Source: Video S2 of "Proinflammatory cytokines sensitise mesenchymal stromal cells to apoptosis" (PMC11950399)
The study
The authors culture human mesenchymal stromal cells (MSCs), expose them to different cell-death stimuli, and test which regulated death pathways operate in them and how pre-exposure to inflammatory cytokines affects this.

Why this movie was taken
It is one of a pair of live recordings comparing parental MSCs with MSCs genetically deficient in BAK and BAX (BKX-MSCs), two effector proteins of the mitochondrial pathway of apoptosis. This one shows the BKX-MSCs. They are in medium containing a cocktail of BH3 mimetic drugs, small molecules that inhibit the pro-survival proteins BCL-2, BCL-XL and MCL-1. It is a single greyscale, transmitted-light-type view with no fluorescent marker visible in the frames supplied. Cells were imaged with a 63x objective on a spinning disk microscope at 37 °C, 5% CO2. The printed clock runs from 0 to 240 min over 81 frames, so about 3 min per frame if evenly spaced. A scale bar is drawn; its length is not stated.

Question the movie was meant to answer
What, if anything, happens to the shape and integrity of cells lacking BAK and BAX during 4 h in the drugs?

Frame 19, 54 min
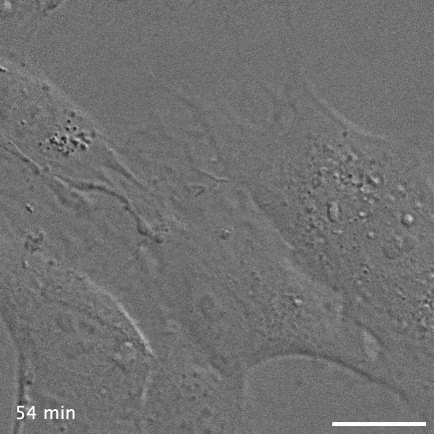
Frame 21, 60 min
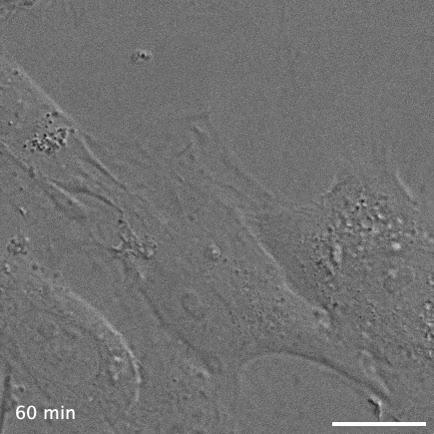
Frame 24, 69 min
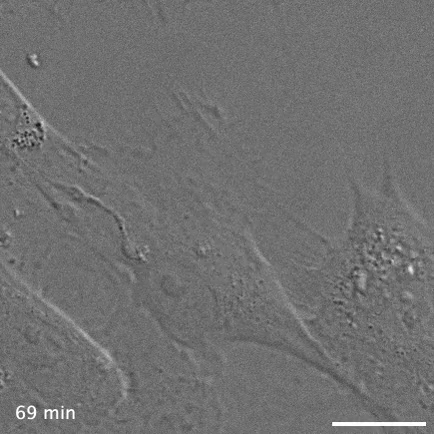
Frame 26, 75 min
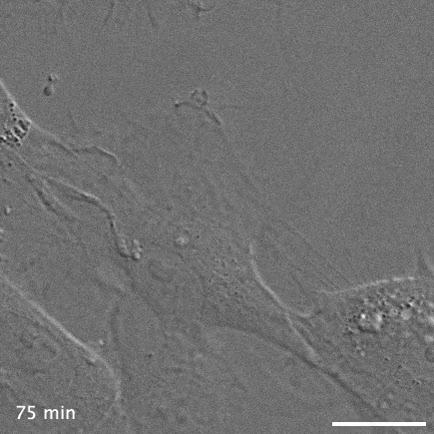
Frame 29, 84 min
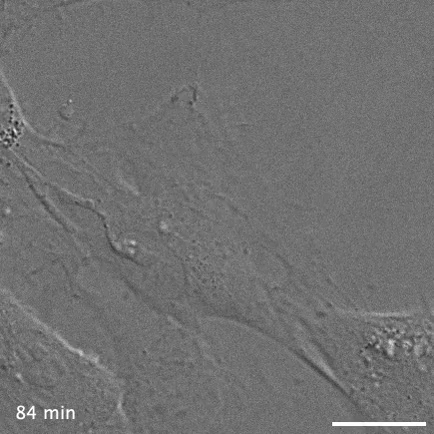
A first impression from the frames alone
One attached body travels from the central cell's sheet to its rear, changes between round, rod and two-lobed, and becomes a necked appendage. Seen: a compact body is carried to the nuclear region by about 54 min, suddenly looks like a rod at 102 min (frame 35), is compact again at 108 min, then is two-lobed or elongated by turns. It stays with the rear of the moving cell, lengthens into a lobed cluster from 180 min and sits outside the withdrawing rear margin by 198-204 min. Known: surface-bound particles ride rearward actin flow, and fibroblasts can leave membrane behind on retraction fibres. Inference: a rod-shaped particle standing and tipping over explains the 3 min switch better than a deforming vacuole. A midbody remnant, a cell fragment, a microbe or a packet of cell material being shed are all open. The last would matter here, because cells kept alive under mitochondrial stress might discard damaged contents.

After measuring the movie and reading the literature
Debris rides a cell and trails behind
In one crawling stem cell, a two-micrometre speck moves from the front sheet to the rear, abruptly looks larger and changes shape, and ends up trailing from the back without being seen to detach; similar specks are present in the untreated culture.

What follows is one body on one cell. Its identity, its motor and any drug role cannot be tested here: there is no z-stack, no marker, no vehicle-treated BKX movie and no frame between 99 and 102 min.

Seen: a speck about 2 um wide can be followed from frame 1, earlier than the first reader said, to the cell's rear at 240 min. Its distance to the nucleolus falls from 192 to 47 pixels over frames 12-24, with speeds of about 0.7, 1.9 and 0.4 um per minute. The fast phase, 32 nm/s, is within the range for beads carried by actin flow on fibroblasts. The slower start does not fit a simple fast-front flow. Surface position is inferred.

Also seen: at 102 min the body abruptly looks like a 7 um rod. Tipping of one rod should keep its total signal similar. Thresholded signal instead rises 2.4-3.3-fold in 9 of 9 settings, and no later single step exceeds 2.0. The cell's focus is steady: a neighbouring knob changes 0.93-fold. After the step, compact (n=7) and elongated (n=12) frames have similar totals while peak brightness falls with length (rho -0.82), which suits a reorienting object. Joining of a second piece is my leading account, at only about 50%. Against it: no landing is seen, post-step totals vary 2.7-fold, the unthresholded sum shows no step in 3 of 3 apertures, and a focus change or unmasking of the body alone would escape the control. Tipping of a half-hidden rod or swelling remain open.

At the rear, a thread from a neighbour lines up with the body in frames 53-58, and a lobe appears at frame 59; pulling may have helped make the neck. The cluster lies outside the rear edge by frames 66-72. No detachment is seen.

Comparable bodies occur in 1 of 3 other movies, untreated Video S3, where one elongates within a 7 min step and carries no Annexin V signal. The whole sequence repeats in 0 of 3; treated parental cells round up too early to test it. Expulsion of damaged contents, known in MSCs and in migrasomes, is unlikely for a body that starts at the front and moves inward, but later addition of cell material is not excluded.

The paper shows the body unmarked in Fig. 5A at 90 and 240 min and I found no description of it; Fig. 2C has BKX cells 95.1% viable by Annexin V/PI. 'No fragmentation' stands. Verdict: a real but ordinary single event, only partly as described.

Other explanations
1) One rod standing then tipping at 102 min (first reader). FOR: suits the alternation afterwards, and a rod partly hidden or out of focus before would give the step. AGAINST: earlier compact frames have about 40% of the total of later compact ones (1512 vs 3517). About 25%.
2) One body swelling, unfolding or budding within 3 min. FOR: soft, lobed later shapes. AGAINST: repeated return to compact form. About 20%.
3) Expelled packet of damaged contents (mitocytosis, migrasome, MSC mitochondrial extrusion). FOR: MSCs do extrude mitochondria; migrasomes are 0.5-3 um. AGAINST: present from frame 1 on the thin sheet, moves inward, not seen to detach; no marker. About 5% for the original body; cell material added later is not excluded.
4) Midbody remnant. FOR: binds cell surfaces. AGAINST: reported 200-600 nm. No marker. About 10%.
5) Microbe. FOR: rod of 7 x 1.4 um. AGAINST: later soft and lobed. About 3%.
6) Focus or tracking artefact for the whole sequence. AGAINST: cell focus steady, 3 min continuity. About 5%. A focus change of the body alone remains possible for the step.
7) Neck made by pull from the neighbour. FOR: thread lines up in frames 53-58; lobe appears at frame 59. AGAINST: contact not resolved. About 30%, compatible with the main reading.

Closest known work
NEAREST, passages read: PMC5299216, 1 um beads bound to 3T3 fibroblast surface move toward the nucleus with actin, 46.6+/-23.3 nm/s. Same: inward movement at similar speed. New here: only the later history of one unlabelled body, with abrupt enlargement and parking at the rear, n=1 and without mechanism.
PMC4598952, passages read: MSCs bud mitochondria outward in LC3 vesicles. Same: human MSCs, surface bodies. Differs: labelled, outward.
PMC9023195, passages read: migrasomes 0.5-3 um. Same: size, rear. Differs: formed on retraction fibres, released.
PMC6639393, passages read: midbody remnants bind and enter cells. Same: surface-bound. Differs: marked, internalised.
PMC7994562, passages read: remnants of 200-600 nm. Differs: smaller.
PMC5533874, passages read: MSC bulges 20-300 nm high, lasting 10-20 min. Differs: smaller, transient.
PMC2681411, search opening only: BH3 peptides fragment mitochondria without BAX/BAK; background only.

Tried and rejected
Whole-cell focus change as cause of the step: rejected (knob 0.93x, granule contrast flat); body-only focus change not rejected. Simple tipping at 102 min: disfavoured, not excluded. Robustness of the step: holds in 9 of 9 thresholded settings, fails in 3 of 3 unthresholded sums. My earlier wording that the total 'stays there' is withdrawn: it varies 2099-5736. Phase correlation for drift: locks to fixed-pattern noise, replaced by nucleolus distances. First segmentation merged bright and dark DIC halves, replaced in a check. Annexin V at Video S3 bodies: green 0.00 in 14 of 14 frames while other spots reach 82; it says nothing about Video S2. Scale-bar search in S3 caught the image border and was not used.

